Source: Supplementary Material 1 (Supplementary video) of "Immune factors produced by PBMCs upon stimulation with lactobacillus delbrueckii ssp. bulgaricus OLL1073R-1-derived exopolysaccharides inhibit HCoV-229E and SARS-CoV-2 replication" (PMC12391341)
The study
The authors stimulate human peripheral blood mononuclear cells with R-1 EPS, exopolysaccharides from the yogurt bacterium Lactobacillus delbrueckii ssp. bulgaricus OLL1073R-1, collect the cell-free supernatant (R-1 sup), and test what it does to coronavirus infection of MRC5 human lung fibroblasts.

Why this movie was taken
To follow the condition of infected cells live. MRC5 cells were pre-treated with supernatant for 24 h, washed, then infected with HCoV-229E. Left panel: Control sup (from unstimulated blood cells). Right panel: R-1 sup. Grey is phase contrast; green is Incucyte Cytotox dye, which marks cells whose membrane integrity is lost (counted as dead). The paper's matching figure used donor #1; the donor is not stated for the movie. Imaged every 2 h on an Incucyte S3; the printed clock runs from 0d 00h to 3d 08h in the usable frames. Scale bar 100 µm.

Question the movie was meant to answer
How do cell appearance and the number of green cells change over time after infection, and do the two pre-treatments differ?

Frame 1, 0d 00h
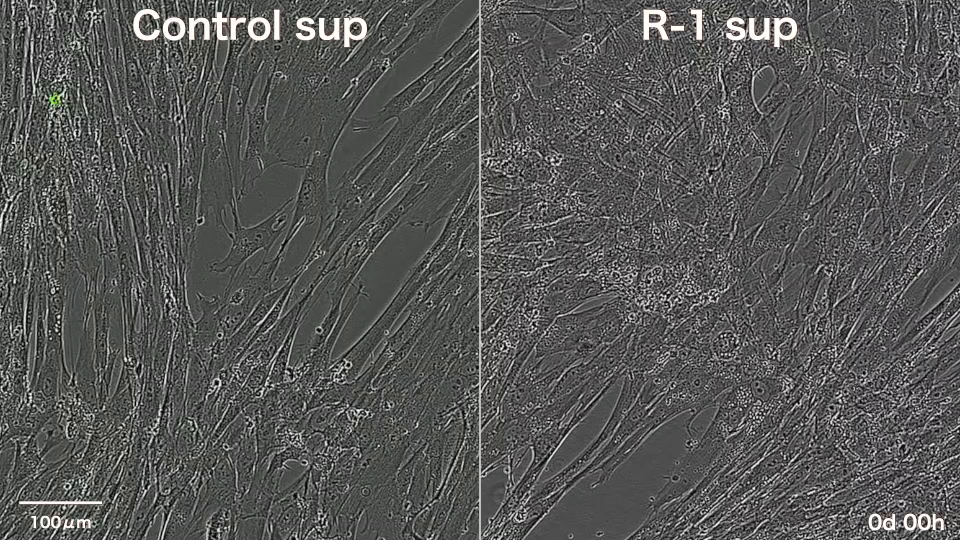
MRC5 lung fibroblasts are adherent, spindle-shaped cells that crawl, align with their neighbours and form a contact-limited sheet. HCoV-229E is known to enter human cells through aminopeptidase N (CD13), then copy its RNA in the cytoplasm on remodelled membranes. Productive infection can eventually round up, detach or kill the host. Cytotox dye is excluded by an intact plasma membrane, so it reports a late step, membrane failure, and not infection itself; a cell can be making virus and remain unlabelled.

The supernatants were washed off before infection, so a difference between panels would most likely reflect a state the fibroblasts already carry. Blood-cell cytokines such as interferons could induce antiviral genes that way, but nothing here shows which factors are present.

At the start, both cultures are overwhelmingly viable: the fibroblasts are spread and elongated, many run in parallel bundles, and only one clear Cytotox-positive cell, or small cluster of debris, lies in the dense control sheet, with none evident after R-1 sup. Both sheets have cell-free gaps and granular patches. The R-1 field is more crowded, granular and criss-crossed in places, a baseline difference that could be local density or pre-treatment, so each panel is best compared with its own start.

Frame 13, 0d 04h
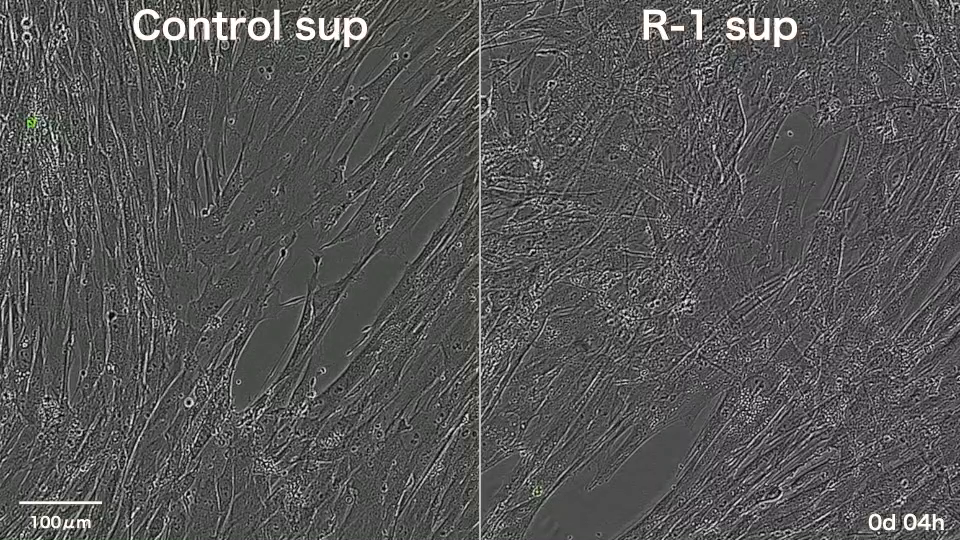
The fibroblasts are still behaving as live, motile cells, and neither sheet yet shows damage attributable to the virus. In the control, thin cells spread across the opening between the dense and diagonal bundles, while long gaps beside it stay open and are bordered and bridged by slender cells. The cell-free share of the sheet therefore hardly falls yet, staying near 4%: cells are rearranging around the open substrate more than closing it. The R-1 sheet also remodels, but its gaps shift rather than simply close: one widens in the upper part of the field while the large lower one persists. Such movement needs working actin and adhesions, so most cells remain functional.

Membrane failure stays rare. The control keeps about one Cytotox-positive object, slightly displaced, probably a dead cell or debris carried by its neighbours, and one faint positive spot now lies beside the lower gap in R-1. One spot per field cannot separate the treatments. At this stage any infected cells are probably still in entry or early RNA replication, which neither phase contrast nor the dye reports.

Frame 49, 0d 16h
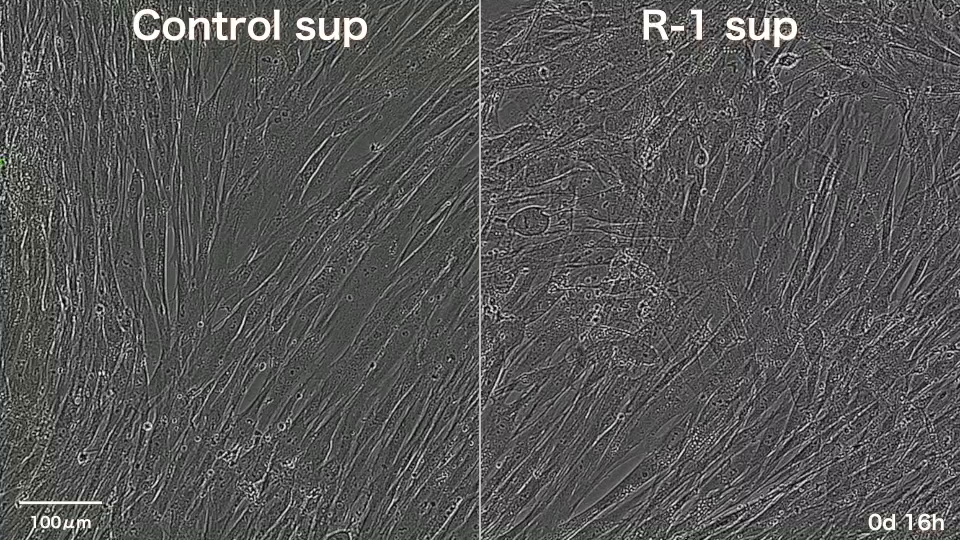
Both fibroblast sheets are still closing and aligning, so most cells keep working actin and adhesions through the first 16 h. In the control, cells spread into the remaining gaps and by 16 h form a nearly continuous sheet of long parallel bundles. The R-1 culture now does the same, more slowly: its upper gap fills with slender cells, and its large lower gap shrinks to a narrow slit. The earlier difference in gap closure therefore looks like a delay, probably tied to starting layout, while its criss-crossed, granular patches persist.

A few swollen or rounded cells appear in R-1 from about 8 h, and one in the control near 12 h. They exclude Cytotox and could be dividing, transiently retracting or stressed. The control's single positive object drifts to the field edge and R-1's faint spot is gone; the diffuse haze is background, not cells. HCoV-229E may already be replicating, but neither sheet shows a spreading cytopathic effect.

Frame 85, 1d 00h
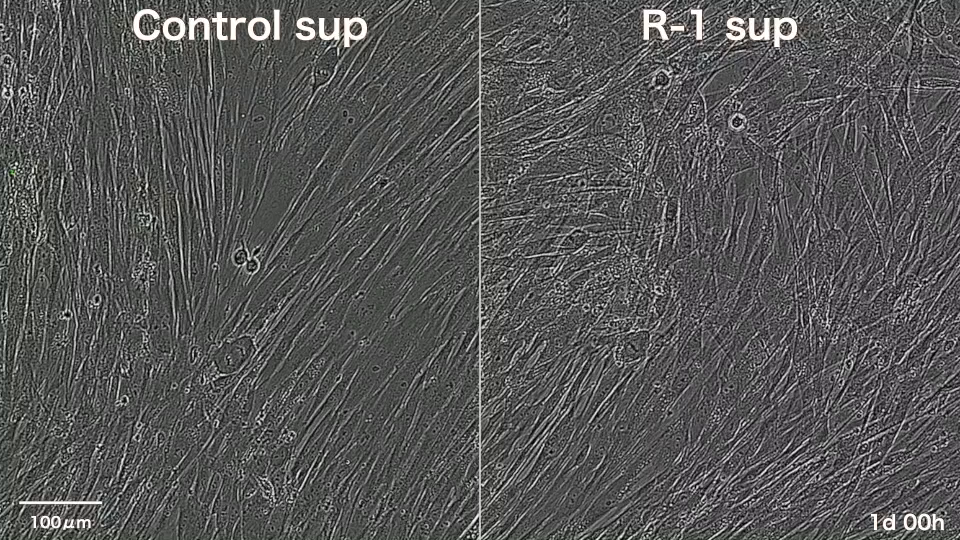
By 24 h both fibroblast sheets are still intact, motile and tightening. After R-1 sup, slender cells close the last of the lower gap, and the crowded centre looks somewhat more aligned, which supports a delay rather than lasting damage. The control keeps its continuous bundles.

The rounded cells now separate by how long they last. Several swollen cells in R-1 are gone by the next image, as expected if they round for mitosis and respread, though division itself is not resolved. The control gains two touching round cells at 24 h, possibly new daughters. One bright round cell in R-1 instead drifts across the upper sheet for about 8 h without respreading, too long for ordinary mitosis. It is probably detached or stressed, but it still excludes Cytotox.

Only faint Cytotox specks remain at the control's dense edge, and no clear positive cell appears in R-1. Any infection has not yet caused widespread membrane failure, and the treatments cannot be separated by death.

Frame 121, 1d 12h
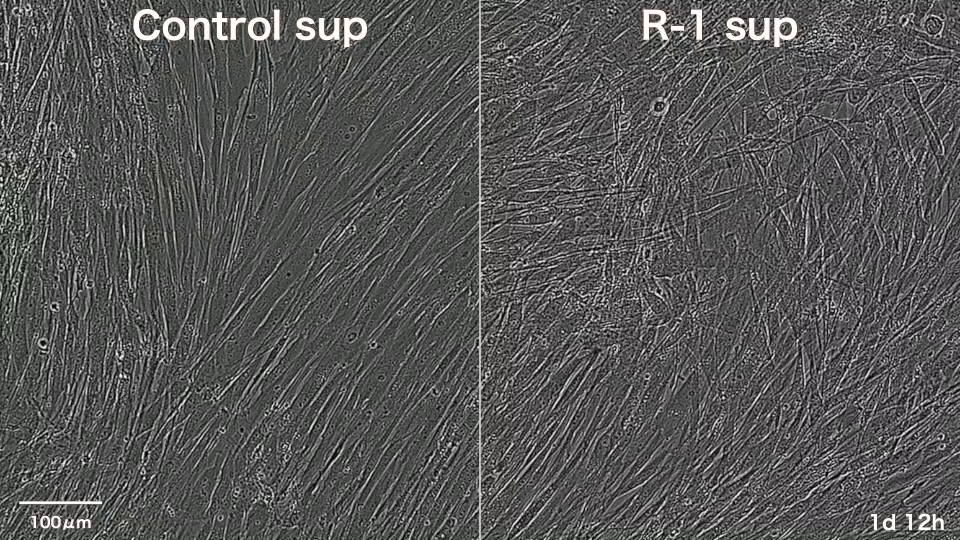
Both fibroblast sheets stay continuous through 36 h, with no spreading rounding or detachment, so any infection has not yet overwhelmed adhesion or membrane integrity. The control's touching round pair is gone by 28 h without leaving a gap or Cytotox signal, which fits daughters respreading after mitosis. Brief swollen cells in R-1 likewise disappear. R-1's persistent round cell is still unspread after about 20 h but excludes Cytotox, and is probably carried by the moving cells beneath it.

A small slit in the R-1 centre closes, while slender cells cross it at several angles, probably overlapping in layers. The gain in alignment made during the first day levels off there rather than continuing, and the sheet as a whole stays less ordered than the control.

Only the control shows any new Cytotox signal, and it is weak and brief: two small spots appear in its dense bundles around 28–32 h, at about half the brightness of the dead object present at the start, then fade. The old signal at its dense edge also sinks to background, so by 36 h neither sheet holds a clear positive. Such fading could reflect displacement or loss of dead-cell material. It may be early viral killing, but that crowded side carried dead material from the start, so a treatment effect remains unproven.

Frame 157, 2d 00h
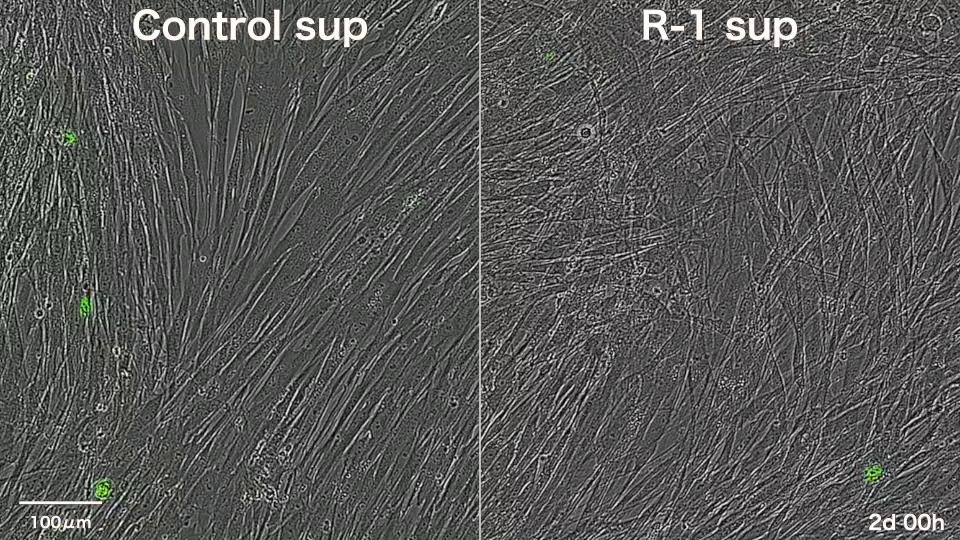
Individual fibroblasts are now losing membrane integrity in both cultures, while the sheets around them stay spread and continuous. In the control, Cytotox signal comes up first in one cell low in the dense bundles at about 40 h, then faintly in another higher up and in a third between them by 44 h. All three brighten and persist, unlike the earlier fading spots, so these look like real, lasting membrane failures. The middle one is compact and lies along its bundle, as expected of a dye that lights up on nuclear DNA in a cell that died in place.

R-1 sup does not prevent death: one cell in its lower bundles turns clearly positive about 4 h after the first control cell, and a weaker spot appears near the top. That R-1 cell first breaks into refractile granules without dye, then gains signal over the next one or two images. In the control, a strand of the diagonal bundles likewise turns granular and beaded by 44 h and is only faintly labelled by 48 h. Cell breakdown therefore comes before membrane failure in both cultures. R-1's persistent round cell still excludes dye after about 32 h.

The timing fits late viral killing: in MRC-5 cells infected at one infectious unit per cell, about 90% carried viral nucleocapsid by 48 h and clear cytopathic effect came only afterwards (PMC12802182). Scattered deaths could also reflect crowding, and three clear positives against one is too few to establish protection.

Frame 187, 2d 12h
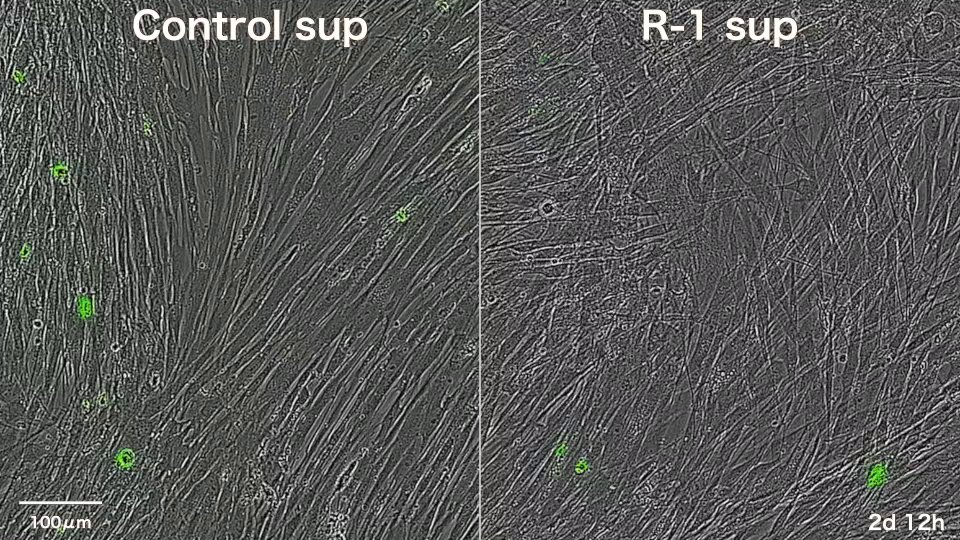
Membrane failure is now spreading cell by cell through both cultures, and faster in the control, while the surviving fibroblasts keep the sheets continuous. The control's three lasting Cytotox-positive cells remain, and weaker positives join them in the dense bundles, bringing the field to roughly eight. One new positive lies in the diagonal bundles, where a granular, refractile patch was only faintly labelled at 48 h, so cell breakdown there probably began before the membrane clearly failed. Its position weakens crowding as the sole explanation; other refractile clumps in those bundles are still unlabelled.

After R-1 sup, the lower positive cell brightens and enlarges. Two cells close to each other, but almost 400 µm away from it, turn positive between 56 and 60 h, so they look like a separate site of death rather than spread from that cell. Only faint specks lie near the top. The persistent round cell still excludes dye after about 44 h.

Asynchronous, late deaths fit cells infected at different times, perhaps through successive viral rounds. Fewer R-1 deaths would fit partial protection or delay, but one field with different starting layouts cannot establish either.

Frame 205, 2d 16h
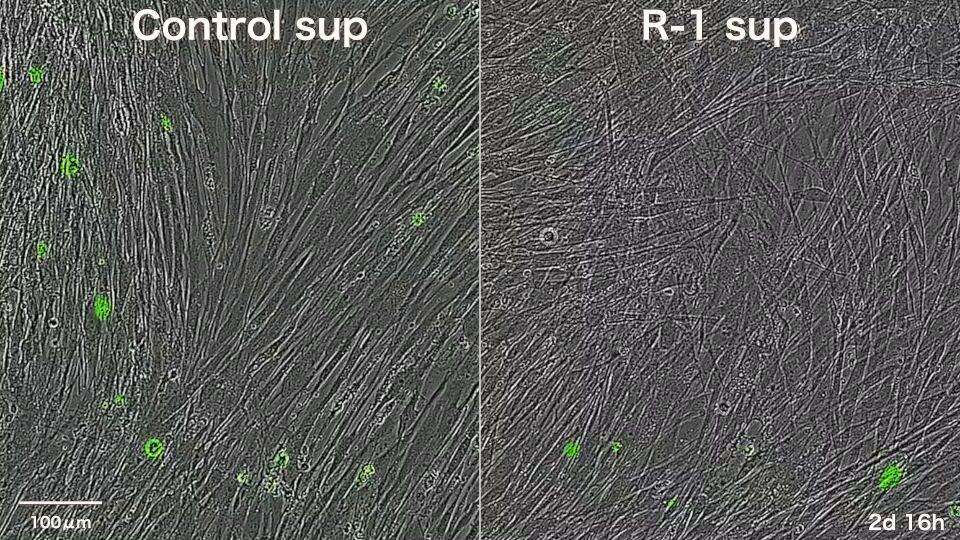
The control sheet is now dying along a visible sequence: individual fibroblasts first collapse into granular, refractile clumps, then lose membrane integrity. Clumps in its diagonal bundles that excluded Cytotox at 60 h turn positive by 64 h, alongside other new positives there, bringing the field to roughly thirteen; one at the edge merely entered as the view shifted. Two fresh clumps in the fan of bundles beside the dense region are still unlabelled, so the dye count probably lags behind injury. Death is also no longer mainly confined to the crowded bundles, which further weakens crowding as the sole cause and fits asynchronous viral killing.

After R-1 sup, death advances more slowly. The three earlier positives remain, a small one joins them near the lower edge, and a couple more are only weak, while the specks near the top fade to haze. The persistent round cell still excludes dye after about 48 h.

The gap between treatments is widening, consistent with delayed or reduced killing, but fewer infected cells and slower death in infected cells would look alike here.

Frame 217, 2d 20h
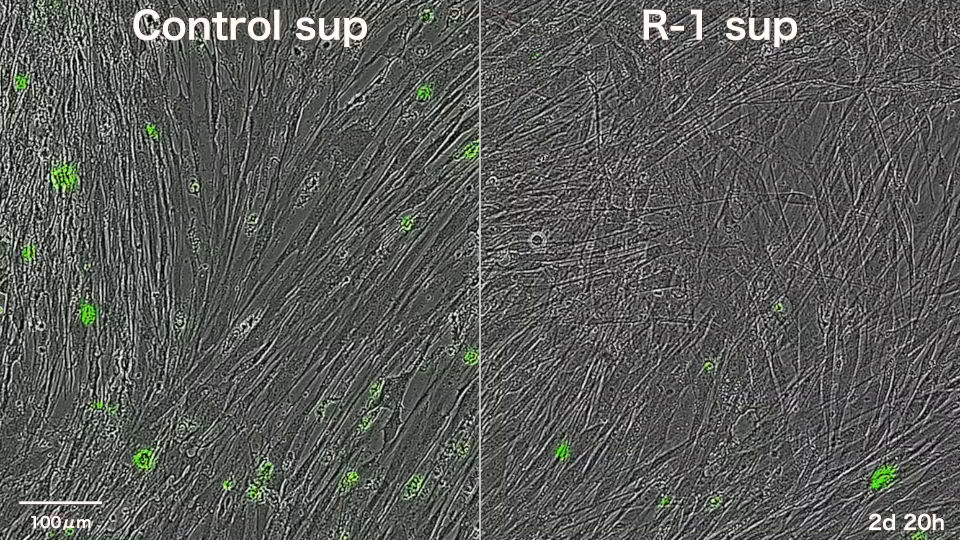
Death in the control is now beginning to cost the sheet its continuity. In the diagonal bundles, several fibroblasts collapse into granular, refractile clumps within about 4 h, some gaining Cytotox signal. Beside them a small cell-free gap lies open, and a dark, granular cell is stretched across it on long arms, as if its body is pulling in while a few adhesions still hold. Lost adhesion and tension around the dying cells probably opened the gap. The grouping fits local virus spread, though nothing here labels virus. In the fan, clumps seen at 64 h now show weak Cytotox signal while new elongated ones form unlabelled, supporting collapse before membrane failure. The control has nearly twenty positives, but some at the edge only entered as the view shifted.

After R-1 sup, bundles stay continuous and two bright positives persist. One small positive disappears; the other signals are small and weak, and at least one appears to drift, perhaps loose cells or debris. The persistent round cell still excludes dye after about 52 h. R-1 thus lags in collapse as well as dye uptake, so the difference is not just in labelling.

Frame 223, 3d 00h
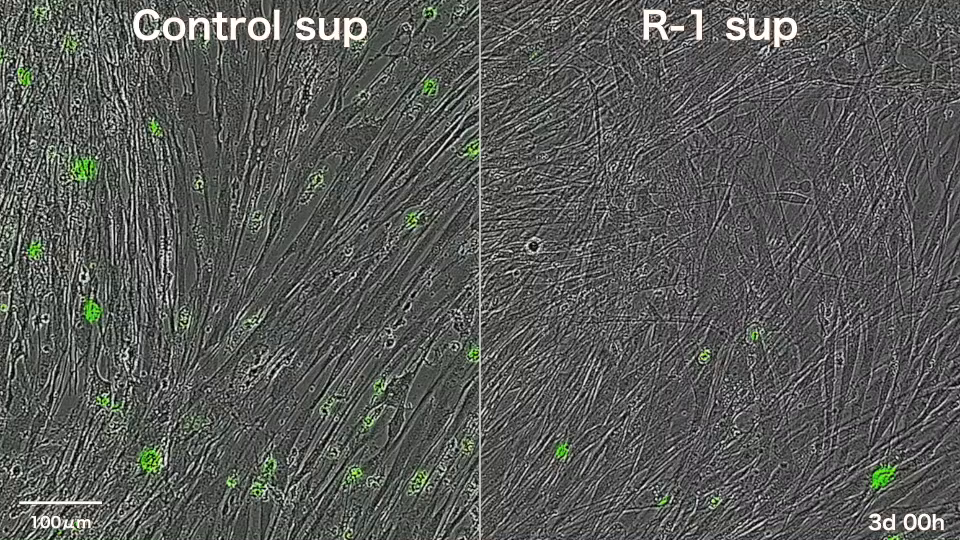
The control fibroblasts keep dying in the same two steps, and individual cells can now be followed through both. In the fan of bundles, two elongated clumps that were essentially unlabelled at 68 h carry weak Cytotox signal by 72 h, so collapse precedes membrane failure by only hours in these cells. Just below them, part of a bundle that still looked fibrous has broken into a large granular patch that excludes dye. Small, round refractile bodies also appear unlabelled among the dense bundles, probably retracting cells or fragments. Positives reach the mid-twenties, many of them weak. The small gap persists but does not clearly widen, so sheet breakdown remains local.

After R-1 sup, death nearly stalls: the two bright positives persist, one of the small ones drifts again, fitting loose material, and no clear new positive or collapse appears. The persistent round cell still excludes dye after about 56 h. This fits fewer or later productive infections, though the frames do not show viral load.

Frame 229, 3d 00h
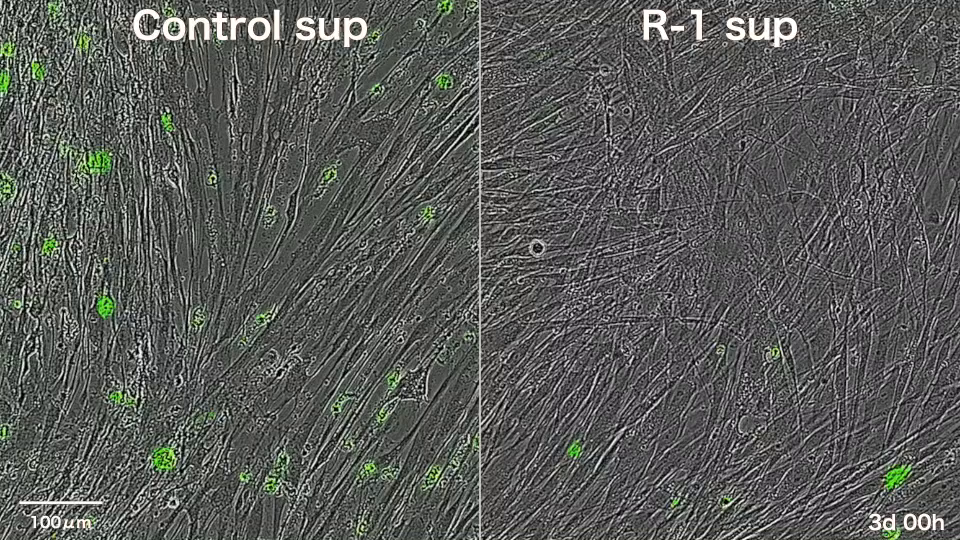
Control fibroblasts are still retracting and failing one after another. In the fan, one of the elongated clumps that was only weakly positive now brightens over a compact spot, probably its nucleus, and a clump high in the diagonal bundles that excluded dye gains weak signal. The large granular patch below still excludes Cytotox, so the lag before membrane failure varies between cells. Fresh unlabelled injury appears too: a refractile cell contracts beside the dense bundles, and a fibroblast in the fan thins into an isolated spindle. The granular cell stretched over the small gap draws in its long arms and becomes a compact star with taut, inward-curved edges, the shape expected when a contracting cell hangs on a few remaining adhesions. Roughly five positives are new inside the sheet; about four more at the control's dense edge merely entered as the view shifted.

After R-1 sup, the two bright positives persist and the long-lived round cell still excludes dye. A few unlabelled round bodies appear in the upper sheet; they may be early rounding or loose material. The printed clock advances in 4 h steps while images are 2 h apart, so these changes took about 2 h.

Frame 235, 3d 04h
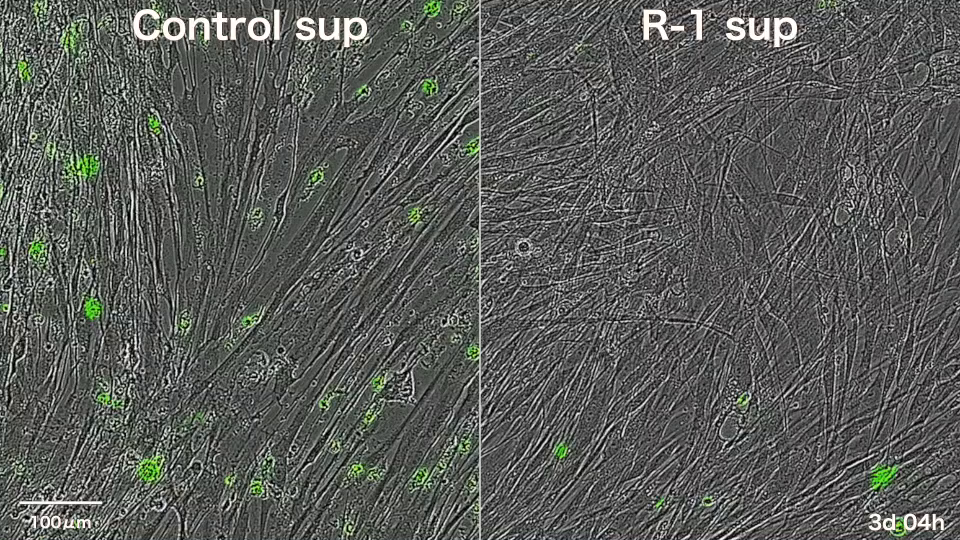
The control fibroblasts now mostly pass through the stages of injury already under way, rather than showing a new burst of membrane failure. Established Cytotox positives persist, the field stays near thirty, and only a couple of weak ones are new inside the sheet; two others at the edge came back into view as the field shifted. The star-shaped cell keeps its taut outline at the gap, so its last adhesions still hold. The large granular patch in the fan compacts yet still excludes dye, so its collapse precedes membrane failure by at least several hours. A cluster of refractile, mostly unlabelled clumps in the diagonal bundles, present since about 68 h, also returns at the edge; it too has stayed collapsed for hours with little dye uptake. Parts of the lower dense bundles look less fibrous, and cell alignment across the control is now falling image by image, probably from lost tension.

After R-1 sup, the two bright positives persist. Several smooth, swollen bodies, about 20 µm across, now stand out unlabelled, most of them in one group on the far side. They could be mitotic, vacuolated or early-injured cells, so protection may be incomplete, but bundles remain continuous. One small positive body moves roughly 60 µm and comes to rest beside a swollen, granular cell, so it behaves as loose material and not as that cell's own death. The long-lived round cell still excludes dye after about 60 h.

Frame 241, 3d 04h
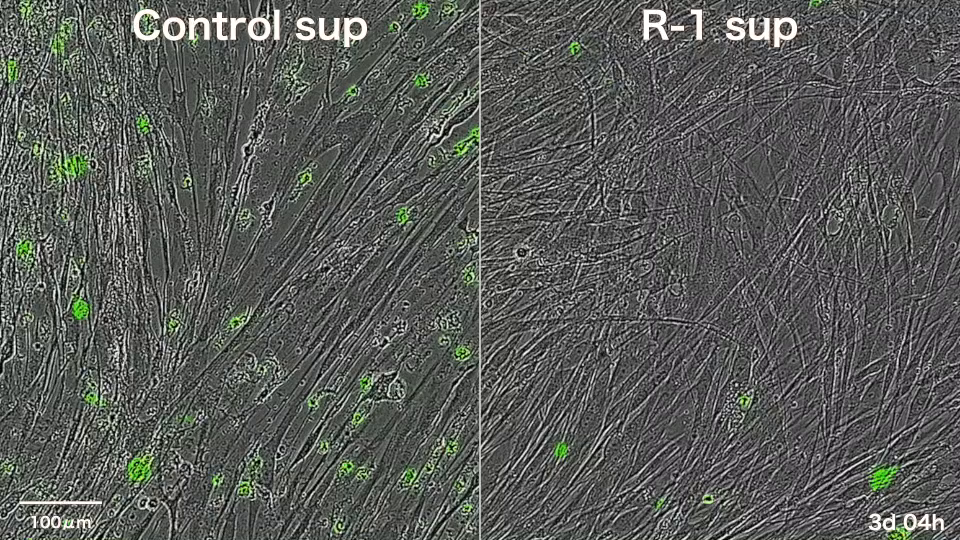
The control fibroblasts are now losing their spread shape faster than they lose membrane integrity. In the fan of bundles, cells that bordered open substrate as long, thin outlines have contracted into thick, refractile, beaded strands that are still unlabelled. Another contracts similarly high in the diagonal bundles, near cells already Cytotox-positive. Failing adhesions and a collapsing cytoskeleton would explain this, probably late in infection. Part of the dense bundles has also turned from fibrous to granular. About eight weak positives come up inside the sheet, among them a spot in the fan's large granular patch, so it too is reaching membrane failure after collapse. The star-shaped cell condenses while a smooth, round swelling about 25 µm wide balloons from one side. Such swelling would fit water entering a failing cell, though its membrane still keeps most dye out.

After R-1 sup, bundles stay continuous, the two bright positives persist and the long-lived round cell still excludes dye. One weak signal near the top becomes a small, distinct spot. The swollen bodies take different paths: one near the settled loose positive shrinks away without leaving a gap, but the group on the far side persists, becomes surrounded by granules and picks up a trace of signal. That group is therefore probably early, progressive injury rather than a passing change.

